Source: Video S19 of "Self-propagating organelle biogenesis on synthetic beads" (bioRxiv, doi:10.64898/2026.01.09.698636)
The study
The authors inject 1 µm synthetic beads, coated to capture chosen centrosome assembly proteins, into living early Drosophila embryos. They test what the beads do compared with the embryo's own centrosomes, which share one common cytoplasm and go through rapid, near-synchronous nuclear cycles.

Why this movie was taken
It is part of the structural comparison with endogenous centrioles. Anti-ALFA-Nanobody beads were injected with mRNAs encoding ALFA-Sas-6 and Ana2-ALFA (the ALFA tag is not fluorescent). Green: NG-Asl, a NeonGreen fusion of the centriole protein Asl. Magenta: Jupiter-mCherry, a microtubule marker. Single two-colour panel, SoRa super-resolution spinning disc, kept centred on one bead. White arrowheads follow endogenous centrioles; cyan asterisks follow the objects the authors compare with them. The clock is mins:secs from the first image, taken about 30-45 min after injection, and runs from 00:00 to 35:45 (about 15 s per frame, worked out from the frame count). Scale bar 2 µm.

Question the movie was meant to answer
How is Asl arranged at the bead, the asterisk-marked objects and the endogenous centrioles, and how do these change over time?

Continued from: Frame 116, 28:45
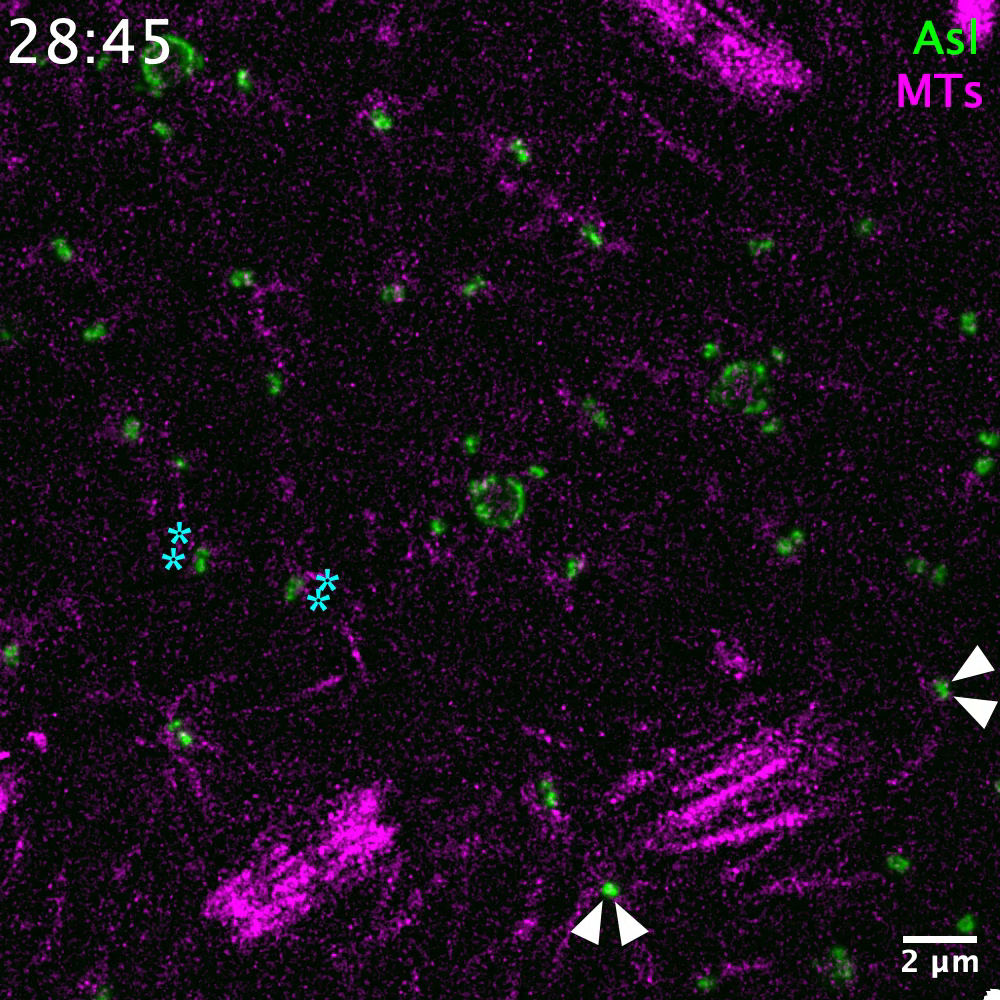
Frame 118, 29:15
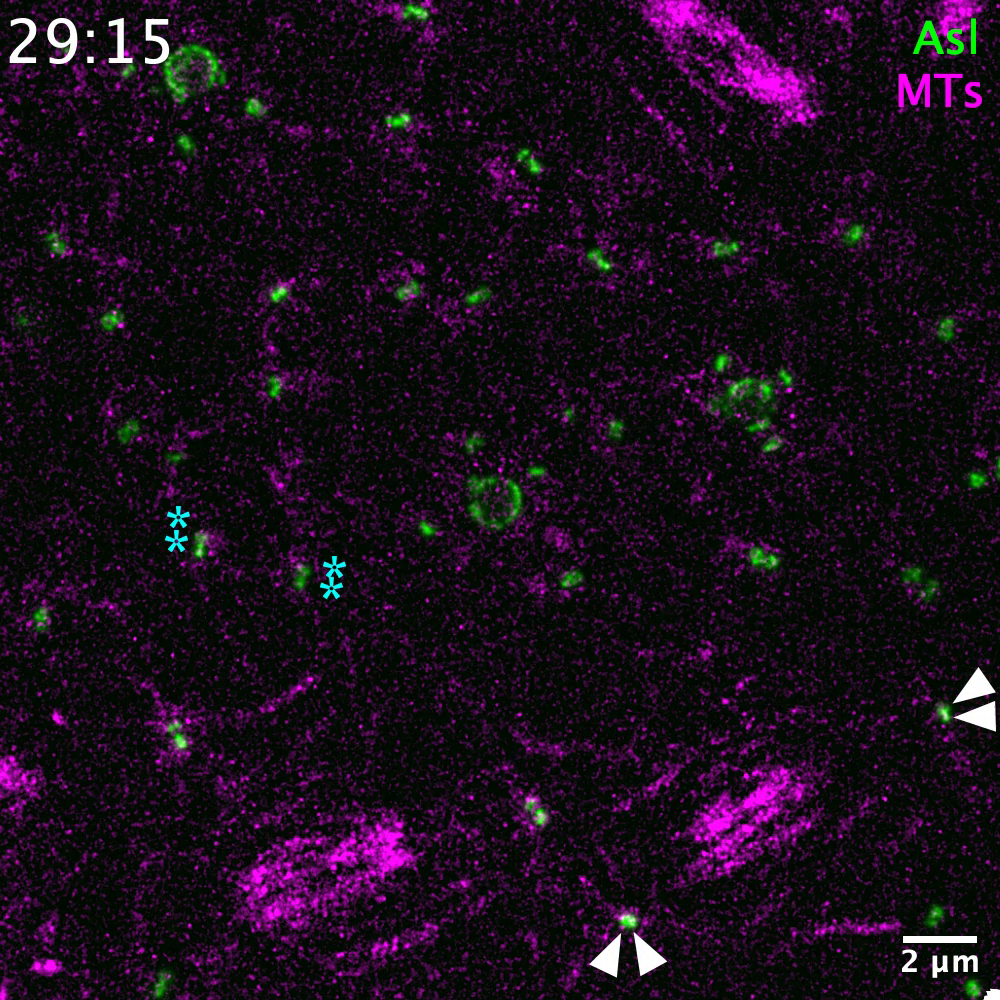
The arrowheaded nucleus has passed from anaphase B into telophase. Its poles hold near 10.5 µm and are about 10.2 µm apart by 29:15, so elongation has stopped well short of the 17 µm reached last cycle, perhaps because the tripolar phase delayed sliding or the nuclei are now more crowded. Meanwhile its Jupiter-labelled midzone shortens from about 5.5 to 4 µm and its bundles draw together, consistent with outer microtubule loss and crosslinking. The Asl-free patch fades by 29:15, suggesting that the extra pole's remnant disassembles, though it may have left focus.

The neighbouring central array shortens to below 5 µm and dims, so this spindle remains slightly ahead.

Jupiter signal strengthens at the lower marked pole and beside several Asl pairs, probably as interphase asters begin to regrow. The asterisk units remain about 2.9 µm apart, each with two lobes about 0.35 µm apart and only weak nearby signal. The central bead's Asl ring keeps its outward bulge, and the neighbouring bead shows one at its rim too, so both may be starting another assembly, though neither has released it.

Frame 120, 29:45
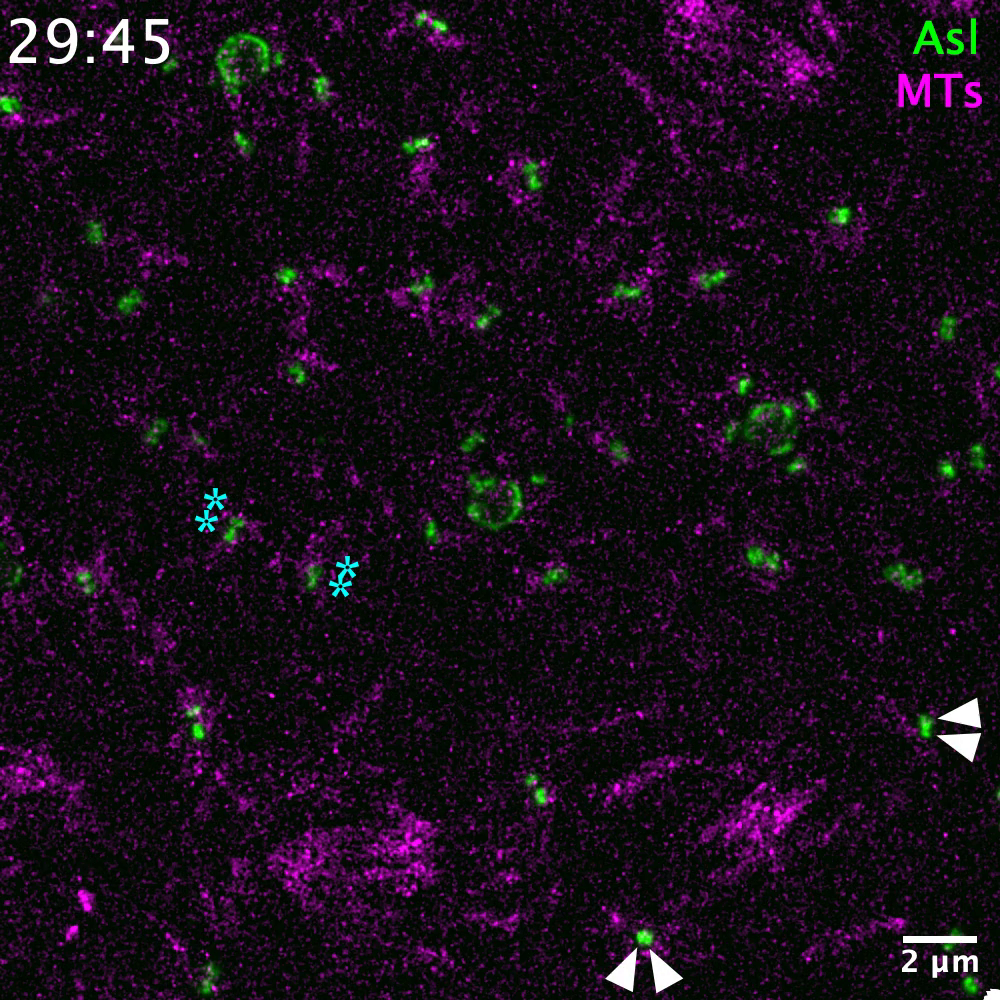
The embryo is moving through telophase as the central spindles come apart and centriole pairs loosen. The arrowheaded midzone keeps roughly its 4 µm length, but its Jupiter-labelled bundles dim and fray; both neighbouring arrays fade as well, one breaking into two patches. Probably crosslinkers are letting go and microtubules depolymerising as interphase begins, though a focus shift could exaggerate the loss. The arrowheaded poles close from about 10.2 to 9.5 µm, mostly in the last 15 s, perhaps because the weakening midzone no longer holds them apart.

In an unmarked, probably endogenous centriole pair, the Asl foci part from about 0.45 to 0.55 µm, consistent with disengagement, while the lower marked pole remains a single compact focus. Many free pairs gain hazy Jupiter signal, fitting interphase aster regrowth. The asterisk units share this weakly: each gathers faint haze, and the left one shows clearer lobes, about 0.4 µm apart, ahead of both marked poles. They drift closer, to about 2.5 µm. The central bead's Asl bulge now protrudes clearly from the ring but stays attached, and neither it nor the nearby foci has a comparable aster.

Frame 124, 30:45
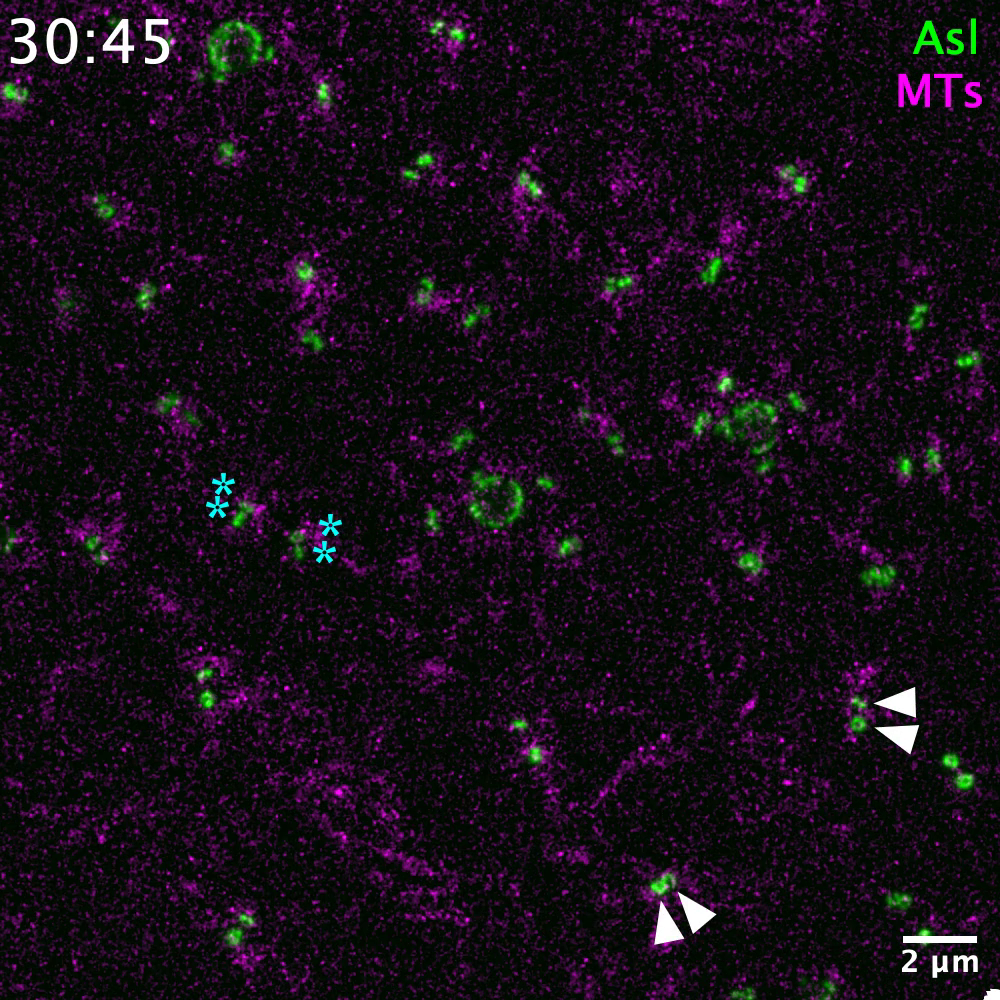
The embryo passes from telophase into early interphase. The arrowheaded nucleus loses its central spindle: the Jupiter-labelled midzone frays by 30:00 and only thin remnants remain by 30:45. Its poles close steadily from about 9.5 to 7 µm, probably recoiling without midzone support. However, several neighbouring centrioles also drift inward, so bulk cytoplasmic flow likely contributes, and could help explain the asterisk units' approach from about 2.5 to 1.7 µm.

Centriole disengagement becomes clear but uneven. The upper marked pole resolves into two small Asl rings about 0.55 µm apart by 30:45, while the lower only becomes two-lobed, about 0.35 µm. One unmarked, probably endogenous pair widens to about 0.9 µm. The asterisk units' lobes, which began to part before those of either marked pole, hold near 0.4 µm with modest Jupiter haze. They are thus ahead of the lower pole but now behind the upper, so these assemblies start on time and then stall rather than start late.

The neighbouring bead's rim bulge becomes a separate focus, supporting another release, while the central bead's bulge stays attached to its Asl ring.

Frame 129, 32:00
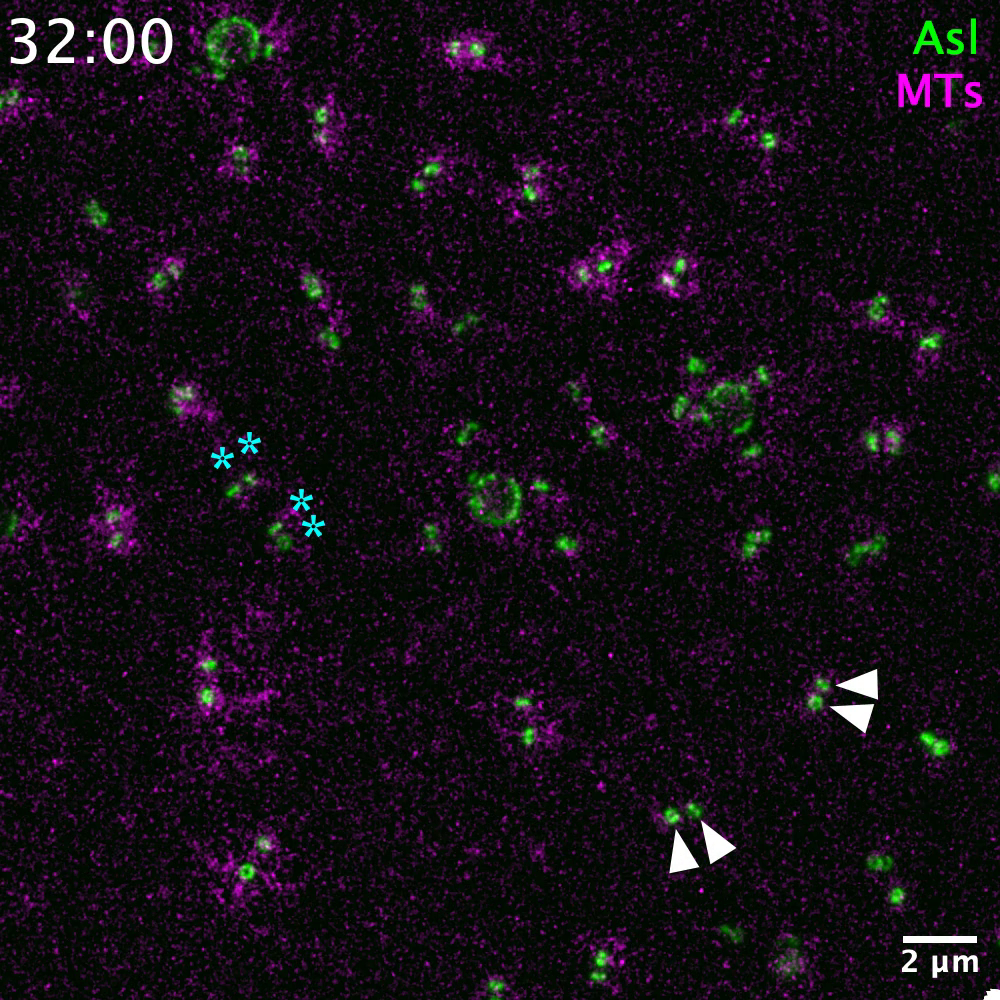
Early interphase is now established: the last thin Jupiter-labelled spindle bundles disappear by about 31:30, and disengagement has caught up at the slower centrioles. The lower arrowheaded centriole opens from two touching Asl lobes to two separate foci about 0.65 µm apart, while the upper pair holds near 0.5-0.6 µm. Unmarked pairs widen too, one from about 0.65 to 0.9 µm.

The asterisk units widen less, the left from about 0.4 to 0.5 µm and the right to about 0.45 µm. This fits duplicated bead-derived centrioles responding to the embryo's clock, but loosening less far than the marked endogenous pairs, which have now both overtaken them.

Jupiter-rich asters strengthen around several unmarked pairs. The asterisk units keep a modest haze, about one and a half times the cytoplasmic level, while the arrowheaded pairs are now almost bare, perhaps partly because of focal depth. Weak aster growth is therefore not peculiar to the bead-derived units in this interphase.

The arrowheaded poles keep closing, to about 5 µm, although their midzone has gone. Neighbouring centrioles drift similarly, so cytoplasmic flow now looks likelier than the recoil I suggested. The central bead keeps its Asl ring, with its bulge still attached, and its nearby foci.

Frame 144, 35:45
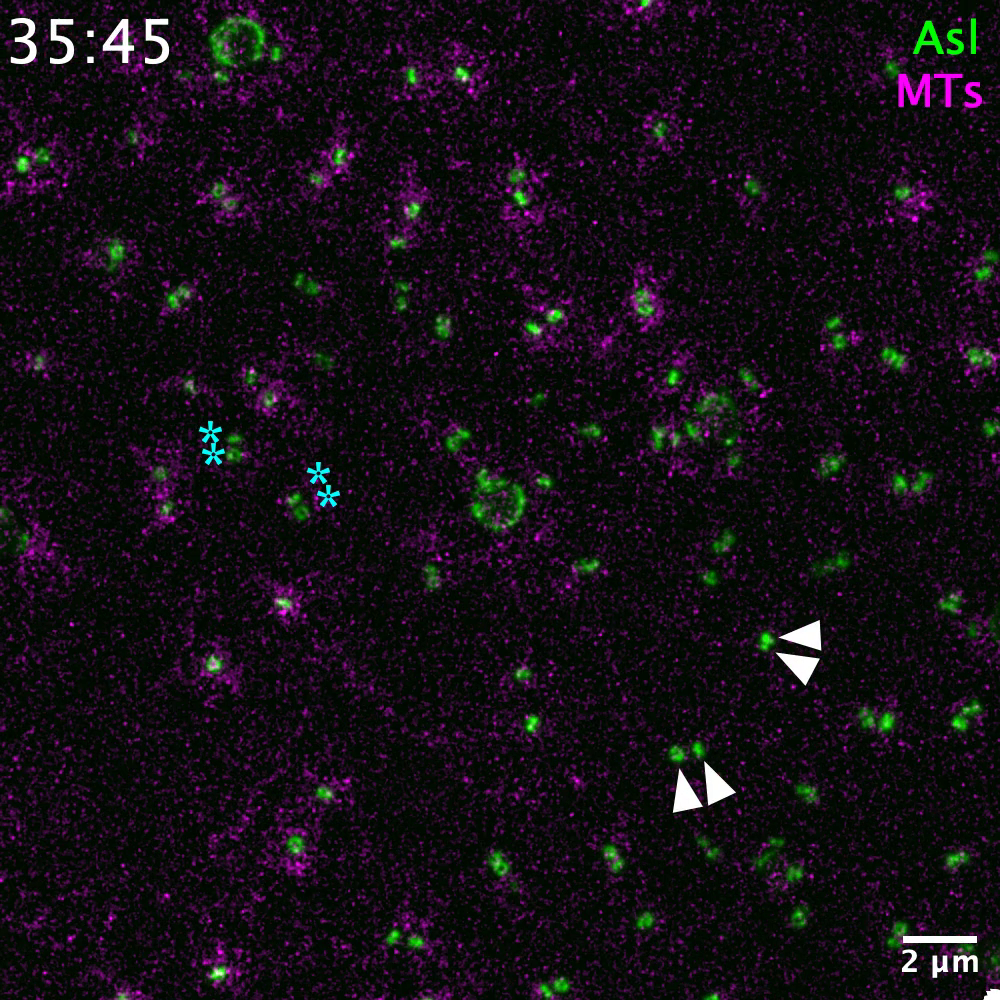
As interphase continues, disengaged centrioles part unevenly, and one of the pairs with asters travels farthest. This unmarked, probably endogenous pair opens steadily from about 0.9 to 2.5 µm, each member keeping Jupiter signal, and others reach about 1.5 µm, fitting motor-driven separation along microtubules. The almost bare lower arrowheaded pair stays near 0.6 µm, while the upper collapses into a compact, barely two-lobed focus by 33:15, probably turning so its members overlap in depth rather than re-engaging. The two arrowheaded poles drift to about 3.7 µm apart.

The asterisk units move from about 1.7 to 2.4 µm apart, but each remains two-lobed at about 0.4 µm, and their modest Jupiter haze fades after about 34:00. The left unit's earlier widening did not progress, so full disengagement is not shown.

Most asters weaken, perhaps as mitosis approaches or through focus; no spindle forms. Two of the bead's nearby foci move outward by about 0.7 µm, but the bulge on its Asl ring grows more distinct without ever leaving, unlike the buds of the last cycle. The bead itself regains almost no aster in this interphase, having had a strong one in the first and a weaker one in the second. Asl retention, assembly release and microtubule organisation are thus clearly separable.

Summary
Sas-6 and Ana2 captured on the bead recruit Asl and appear to seed centriole-like assemblies, which then follow the embryo's shared cell cycle. At 00:00, in mitosis, the bead already carries a broken Asl ring. At mitotic exit part of the ring bulges out, detaches by 02:00 and moves about 6 µm from the bead centre by 09:00 with its own aster. It gains a second lobe during the next mitosis (from about 11:00). Its two units resolve at 13:45, as endogenous pairs disengage, and move 2 µm apart by 19:45. Meanwhile four more foci bud from the bead and detach in turn (about 14:00-17:00). In the third mitosis (about 24:45-29:45) the asterisk units each gain a second body again but build no spindle or strong aster. The endogenous centrosomes form spindles, one transiently tripolar. A further bud swells from the bead at this exit but stays attached. In the last interphase several endogenous-looking pairs separate, whereas the asterisk units remain two-lobed. The bead keeps its Asl ring throughout, while its interphase aster weakens from cycle to cycle.

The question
Largely answered. Asl forms a persistent, uneven ring about 1.3 µm across on the bead (00:00, 14:15, 35:45), which bulges at discrete sites before release (01:15, 13:45, 28:45). At the asterisk-marked objects it forms small rings, bars or paired foci, close in size to the roughly 0.5 µm endogenous rings but often dimmer (09:00, 14:15, 23:30). Asterisk and endogenous units both double in mitosis and resolve into pairs at exit (12:45-14:15). In the third mitosis the asterisk units double again (26:30-27:00), and their lobes start to part (28:15-28:45) before those of the marked endogenous poles, but stall near 0.4-0.5 µm. Because a single centriole seen side-on also gives two lobes about 0.25 µm apart, a bar alone does not show duplication. The movie supports centriole-like Asl organisation and duplication, but cannot show cartwheels or centriolar microtubules, and the final disengagement of the asterisk units is unresolved.

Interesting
1. Mitotic microtubule organisation fails although Asl is present. In interphase the asterisk units' asters match or exceed those of marked endogenous centrioles (06:45, 15:00), yet endogenous asters surge before mitosis (09:45) while the asterisk's does not, and the units are bare at 27:00. They may recruit too little Cnn, Spd-2 or Polo, or need a nearby nucleus. I am fairly confident of the difference, not its cause. Test: image these proteins, and compare endogenous centrosomes lacking nuclei.

2. The arrowheaded spindle becomes tripolar. Its third array points at a bead-derived focus at 25:00, then draws away and persists without Asl at its tip (25:30-27:45), yet the spindle recovers near-bipolar form by 28:45. The assembly may have started a pole it could not hold, though a centriole could lie out of focus. Confidence is moderate. Test: image z-stacks with a histone marker, inhibiting Ncd or Klp61F.

3. Free Asl foci rise from about six at 00:00 to 80 or more at 35:45. Repeated release and duplication could amplify centrioles, but nuclear divisions, drift and focus also contribute, so confidence is low to moderate. Test: count foci in full volumes with and without beads, and photoconvert bead-derived Asl to trace lineages.

